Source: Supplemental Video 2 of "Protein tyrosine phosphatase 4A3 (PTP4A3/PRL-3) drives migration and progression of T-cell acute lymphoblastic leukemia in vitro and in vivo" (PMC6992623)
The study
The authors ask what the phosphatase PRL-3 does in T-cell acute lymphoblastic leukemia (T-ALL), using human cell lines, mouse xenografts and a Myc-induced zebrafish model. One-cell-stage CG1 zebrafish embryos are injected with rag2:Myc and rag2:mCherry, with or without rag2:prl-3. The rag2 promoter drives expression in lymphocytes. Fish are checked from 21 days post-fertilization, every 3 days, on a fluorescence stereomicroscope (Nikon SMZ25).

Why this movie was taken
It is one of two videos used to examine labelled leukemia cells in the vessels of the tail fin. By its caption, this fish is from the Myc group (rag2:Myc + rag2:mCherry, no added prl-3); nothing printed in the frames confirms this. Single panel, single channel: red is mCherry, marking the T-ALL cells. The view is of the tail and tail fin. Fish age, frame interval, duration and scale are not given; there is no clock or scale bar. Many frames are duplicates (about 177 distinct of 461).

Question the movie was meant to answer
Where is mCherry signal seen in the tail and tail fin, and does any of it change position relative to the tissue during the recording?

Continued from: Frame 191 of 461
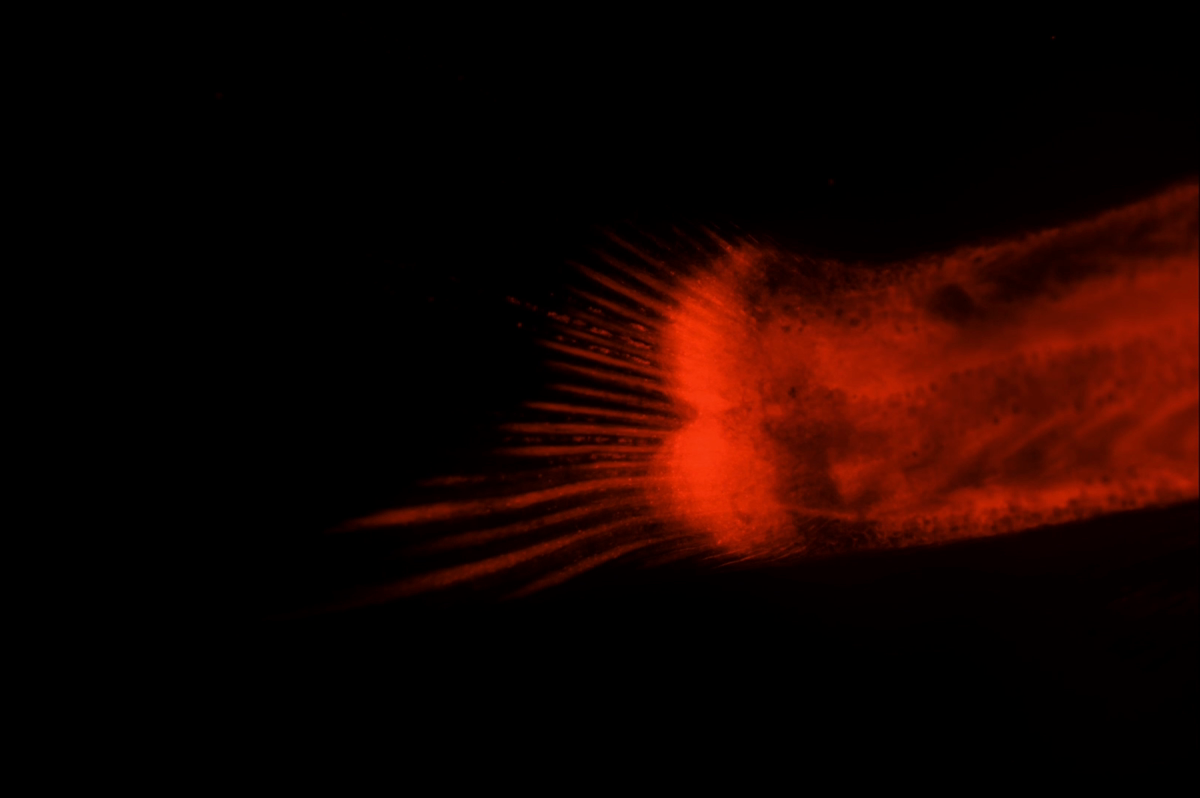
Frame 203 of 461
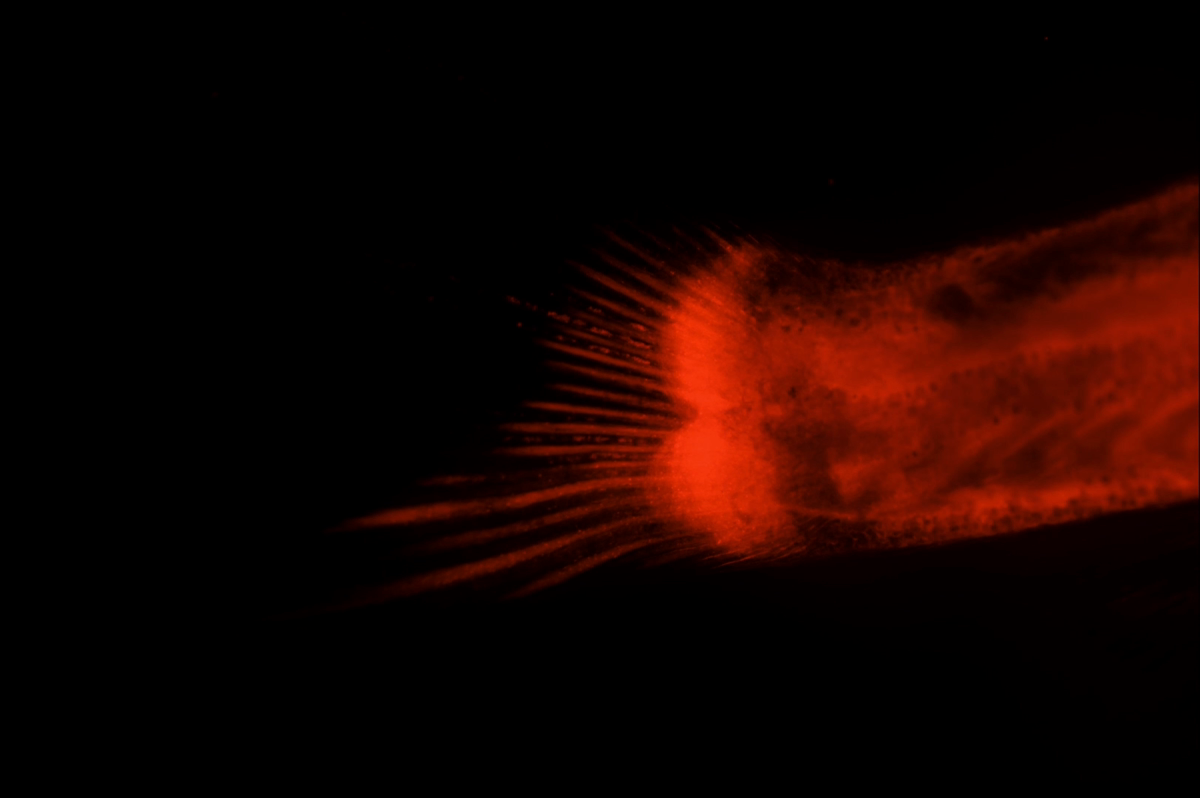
The labelled material in the fin again shows no resolvable net movement. The dorsal granular clusters, the row between the two central rays and the isolated punctum beyond the dorsal streaks keep their order, spacing and outlines. They still fit T-ALL cells held in tissue or small vessels, or fixed autofluorescent cells.

The smallest specks on and beside the ventral rays also hold still. Zebrafish fin vessels generally run along and between the rays (PMC12924073), so this is where labelled cells would pass in blood, and the dark background there would make a passing cell easy to see. None appears in the one new image this interval contains. Circulating T-ALL cells are therefore not shown in the ventral fin, though a sparse or dim population could be missed.

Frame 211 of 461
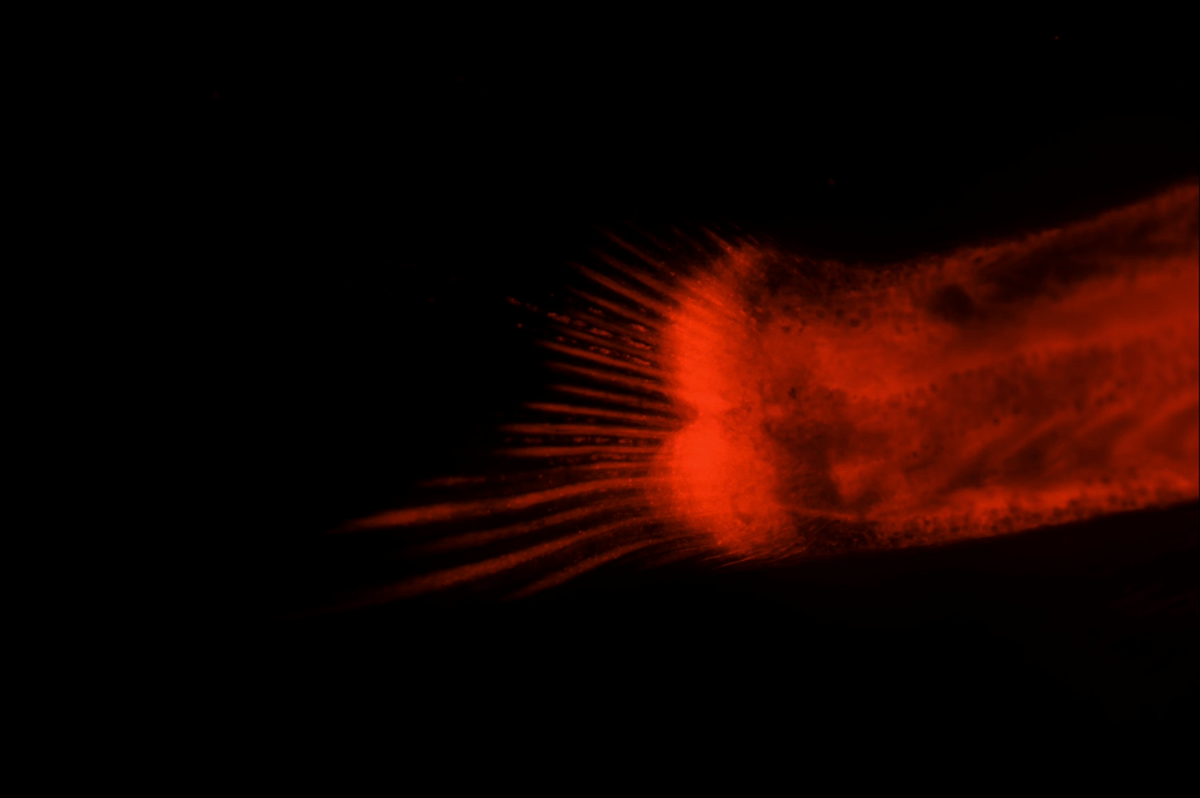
The labelled material in the fin shows no resolvable net movement over these few frames. The dorsal granular clusters, the row between the two central rays and the isolated punctum beyond the dorsal streaks keep their order and spacing, and any tiny offset is shared with the rays.

Several small ventral puncta, including one in the gap above the long ventral ray, one on that ray near the fin base and one along a ray further ventral, can be matched one-to-one and hold their places. Small size therefore does not mark a punctum as a circulating cell: these too are probably T-ALL cells held in tissue or small vessels, or fixed autofluorescent cells.

Nothing in the gaps between the ventral rays is left unmatched. Sparse, fast or dim T-ALL cells in blood remain possible, but this interval does not show them.

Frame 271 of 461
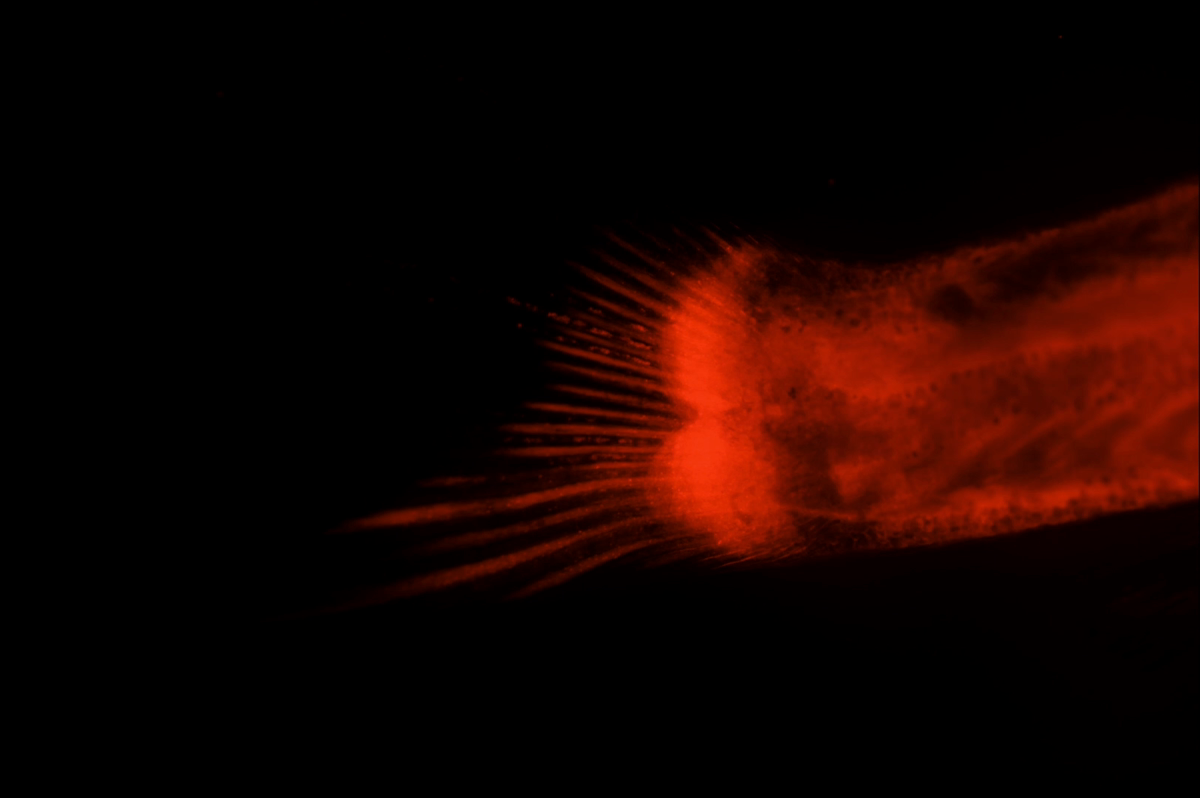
The labelled material in the fin shows no resolvable net movement over this longer interval. The fin sways dorsoventrally by tiny amounts and returns, carrying its granules along, and no slow drift relative to the rays builds up. The dorsal granular clusters, the row between the two central rays and the isolated punctum beyond the dorsal streaks keep their order, spacing and outlines throughout. If they are T-ALL cells, they are probably held in tissue or small vessels and neither crawl a visible distance nor get washed free. Fixed autofluorescent pigment cells remain an equal alternative.

Signal at the fin base and in the tail stalk also neither spreads nor clears, so there is no sign of infiltrate growing or draining, though a recording this short would not be expected to show growth.

The faint speck in the ventral stalk stays near where it brightened and is gone by frame 271, so it is not being carried by flow. No labelled punctum appears or vanishes along the fin rays, so T-ALL cells in blood, if present there, are few, dim or blurred.

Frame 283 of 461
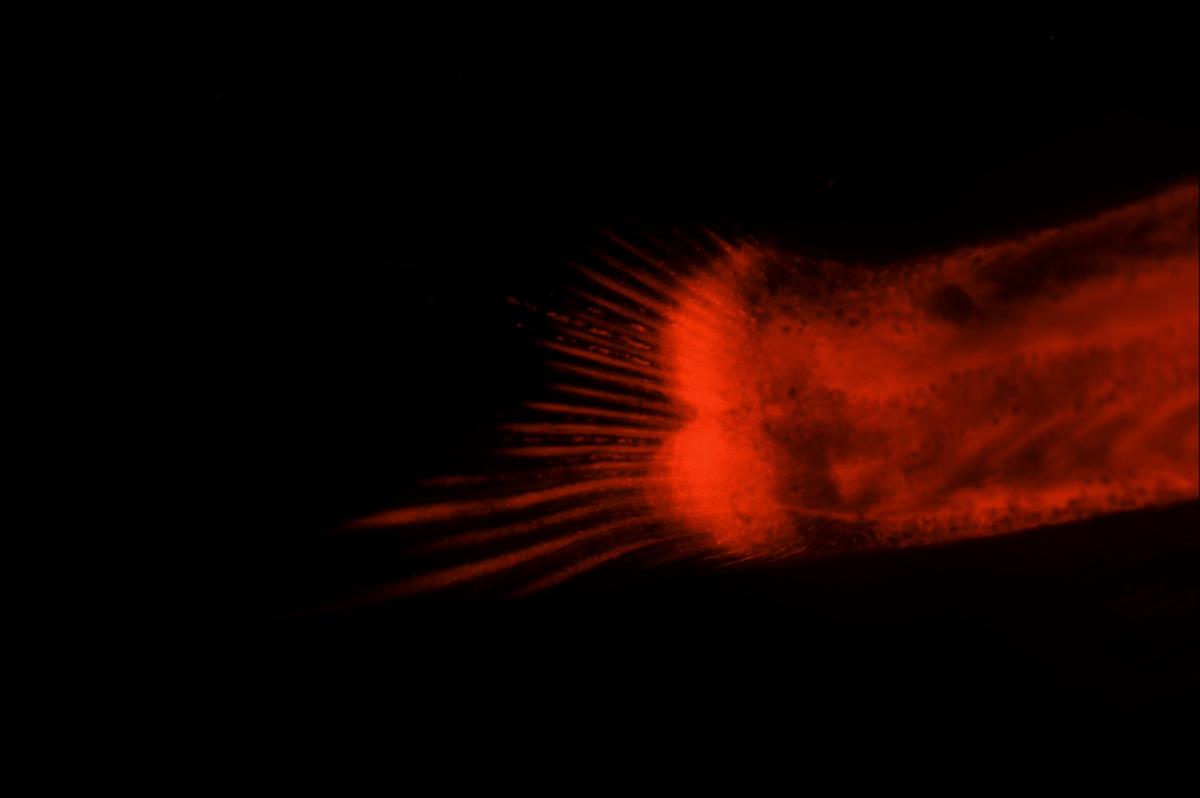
The labelled material in the fin shows no resolvable net movement over this short interval. The dorsal granular clusters, the row between the two central rays and the isolated punctum beyond the dorsal streaks keep their order and spacing, as does a small punctum in the gap above the long ventral ray. These still fit T-ALL cells held in tissue or small vessels, or fixed autofluorescent cells.

The clusters also stay confined to a few dorsal gaps and a central group, while neighbouring gaps lack comparable granules. Leukemia cells could seed or lodge this unevenly, but zebrafish tail-fin pigment cells are also arranged in stripes along the fin, so location does not identify the cells.

The smallest ventral specks are unchanged too, so sparse or fast circulating T-ALL cells remain neither shown nor excluded.

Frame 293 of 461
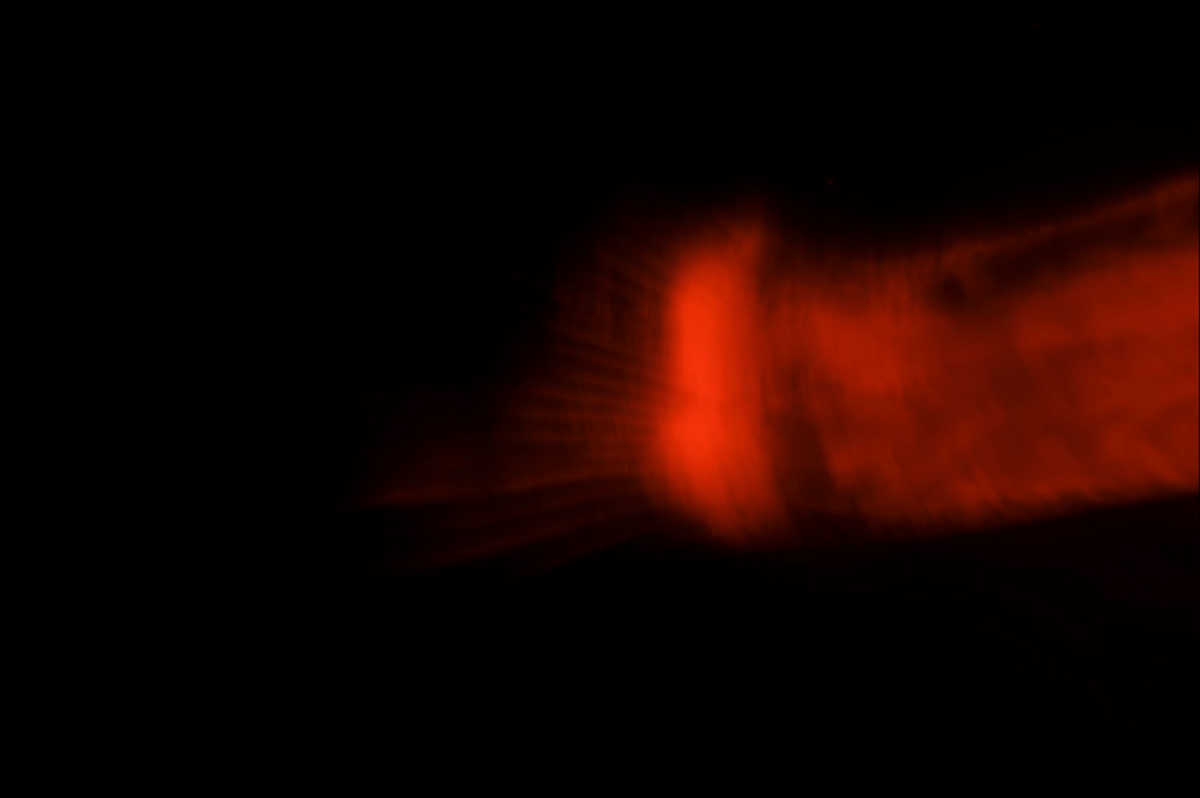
The whole tail swings dorsally while this image is being taken, so this is body movement, not redistribution of leukemia cells. At frame 291, and in the repeated image at 293, the fin lies dorsal of its resting place. Its ray tips have moved roughly twice as far as the fin base, and the near-trunk stalk has risen only slightly. The rays, melanophore-like dark spots and granules are drawn out dorsoventrally, along the direction of the swing, and the smear is strongest in the fin and fills the notch between the two fin-base lobes. Smear and displacement therefore share one cause, a pivot in which the far end of the tail sweeps fastest. The fish may be only lightly anaesthetised and struggling, but a disturbance of the dish could do the same.

The broad pattern persists: the fin base stays brightest, with weaker signal in the stalk. The fainter rays and missing granules do not show mCherry cells leaving, because smearing spreads their signal below visibility. Cell position relative to tissue cannot be judged here, so circulating T-ALL cells remain unresolved. Earlier stillness applied only to those intervals.

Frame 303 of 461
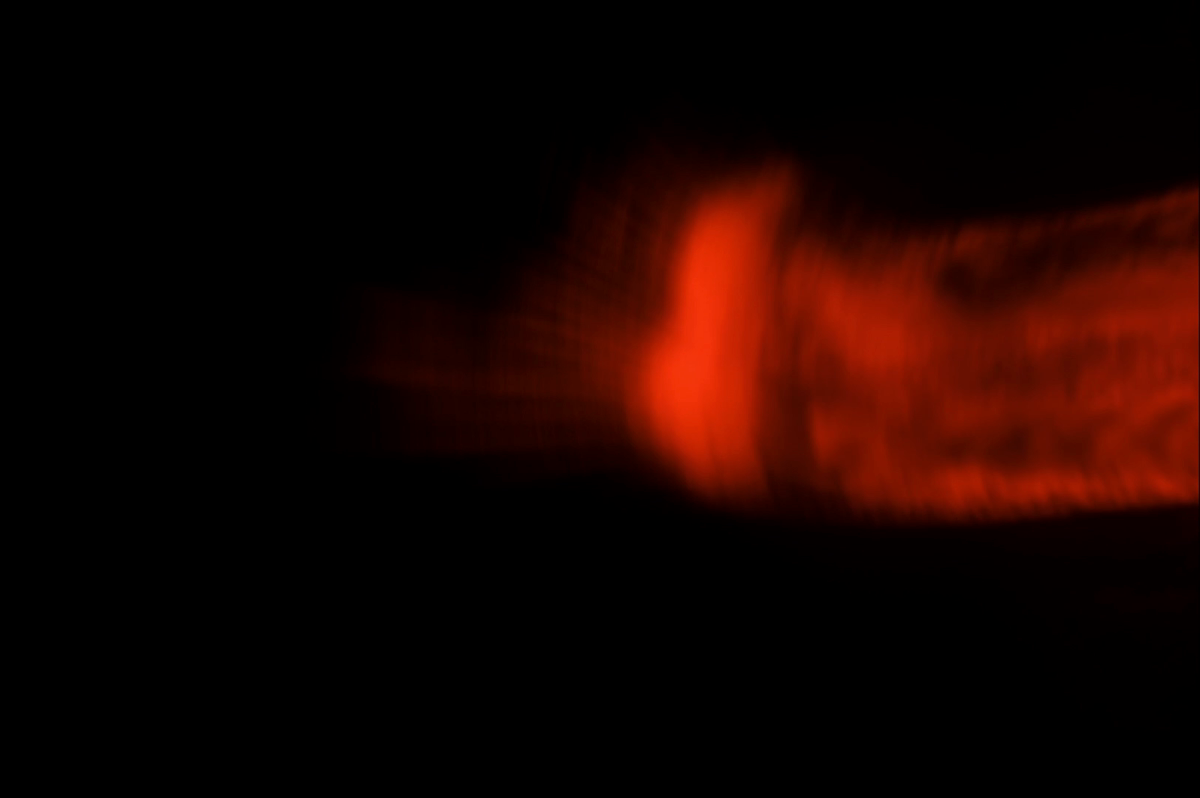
The tail has swung further dorsally, carrying its labelled tissue with it, while the near-trunk part of the stalk drops back slightly the other way. Displacement grows toward the fin tip, so the tail pivots and perhaps bends, rather than the leukemia cells relocating. The change comes in one step between repeated images, so its speed is unknown.

The fin is still moving as the image is taken: the rays are spread into broad bands lying across their own length, in the direction of the swing. Zebrafish trunk muscle bends the body mainly side to side, which in a fish lying on its side would carry the tail through focus. This movement within the plane of view fits better a pivot of the whole body during a struggle, or a disturbed dish.

The fin base remains brightest and its lobed outline partly returns, while bands probably marking muscle segments become clearer in the stalk. That fits altered smear, not new infiltration. The fin granules remain unresolved, so circulation cannot be judged.

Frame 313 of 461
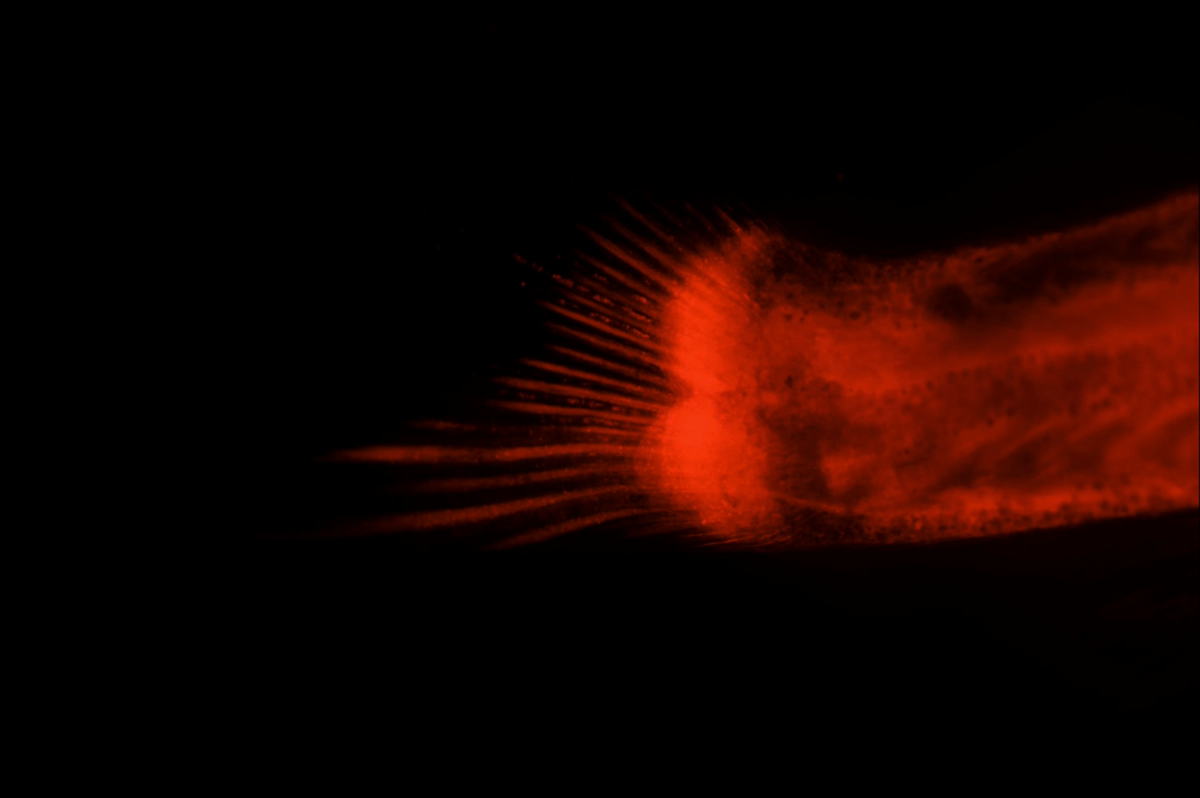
The tail has swung part of the way back ventrally and is sharp again, and its labelled tissue came back with it unchanged. Displacement is again larger in the fin than in the near-trunk stalk, which fits the body settling after a struggle or a disturbed dish. The ray tips have made up only about half of their dorsal swing, so the tail has not yet regained its earlier pose. The recovery falls in one step after repeated images, so its true speed is unknown.

The notch between the fin-base lobes reopens and the rays and melanophore-like spots sharpen together, confirming that the granules were hidden by blur and had not left. The dorsal granular clusters, the central inter-ray row and the isolated punctum reappear in the same gaps and order described before the disturbance. The granules therefore stayed put through the jolt, so if they are T-ALL cells, they are probably held firmly in tissue or small vessels. Fixed autofluorescent pigment cells would behave the same way.

Once the tail is sharp, no punctum travels along a ray, so circulating leukemia cells are still neither shown nor excluded.

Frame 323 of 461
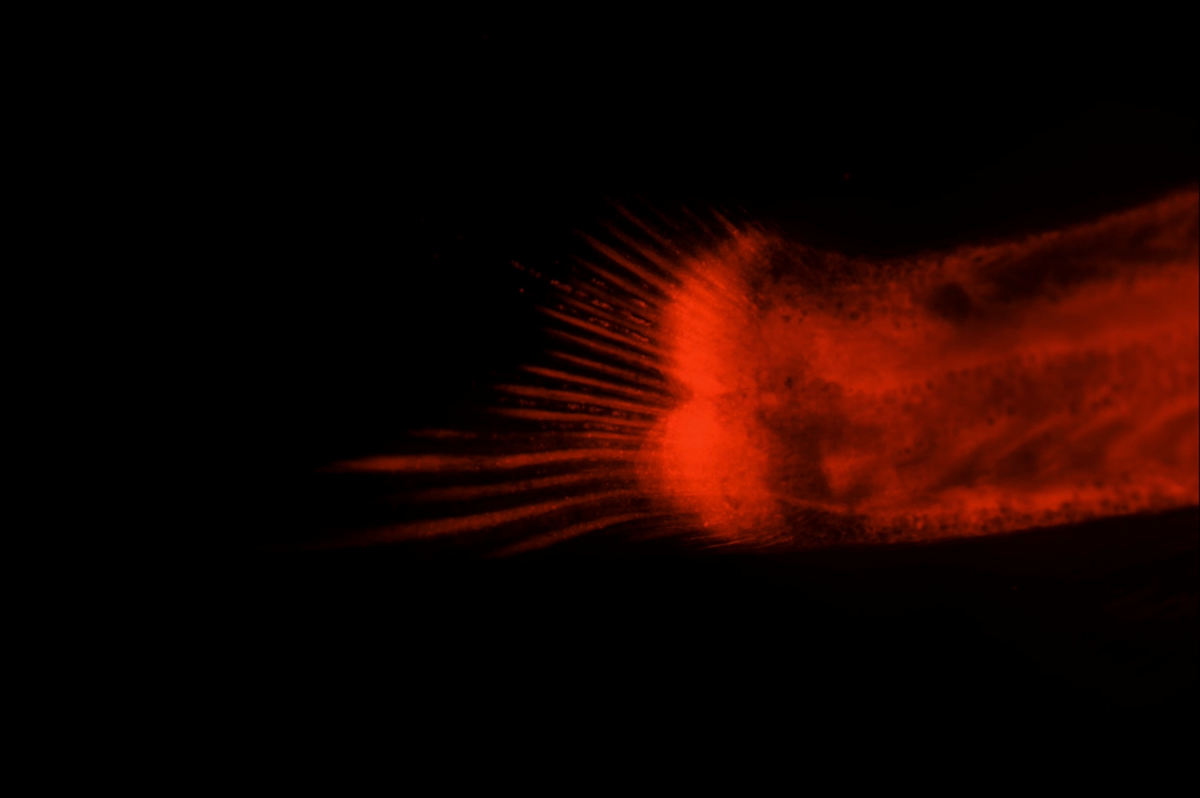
The tail is still settling after the disturbance, carrying its labelled material with it. The rays swing further ventrally, most at their far ends; the fin base follows by about a third as much, and the near-trunk stalk rises slightly the other way. The pivot point lies in the stalk just in front of the fin base, close to where the movement is almost nil. This is one tilt of the whole tail, as in the earlier swing, rather than the fin bending on its base, so passive settling of the body explains it better than the small muscles that move the rays. The shift is complete by frame 321, and the pose holds to 323.

The dorsal granular clusters, the central inter-ray row and the isolated punctum move with neighbouring rays and keep their order, so they remain attached to fin tissue, as lodged T-ALL cells or fixed autofluorescent cells would. No punctum on the ventral rays travels along one, so circulating leukemia cells remain unresolved.

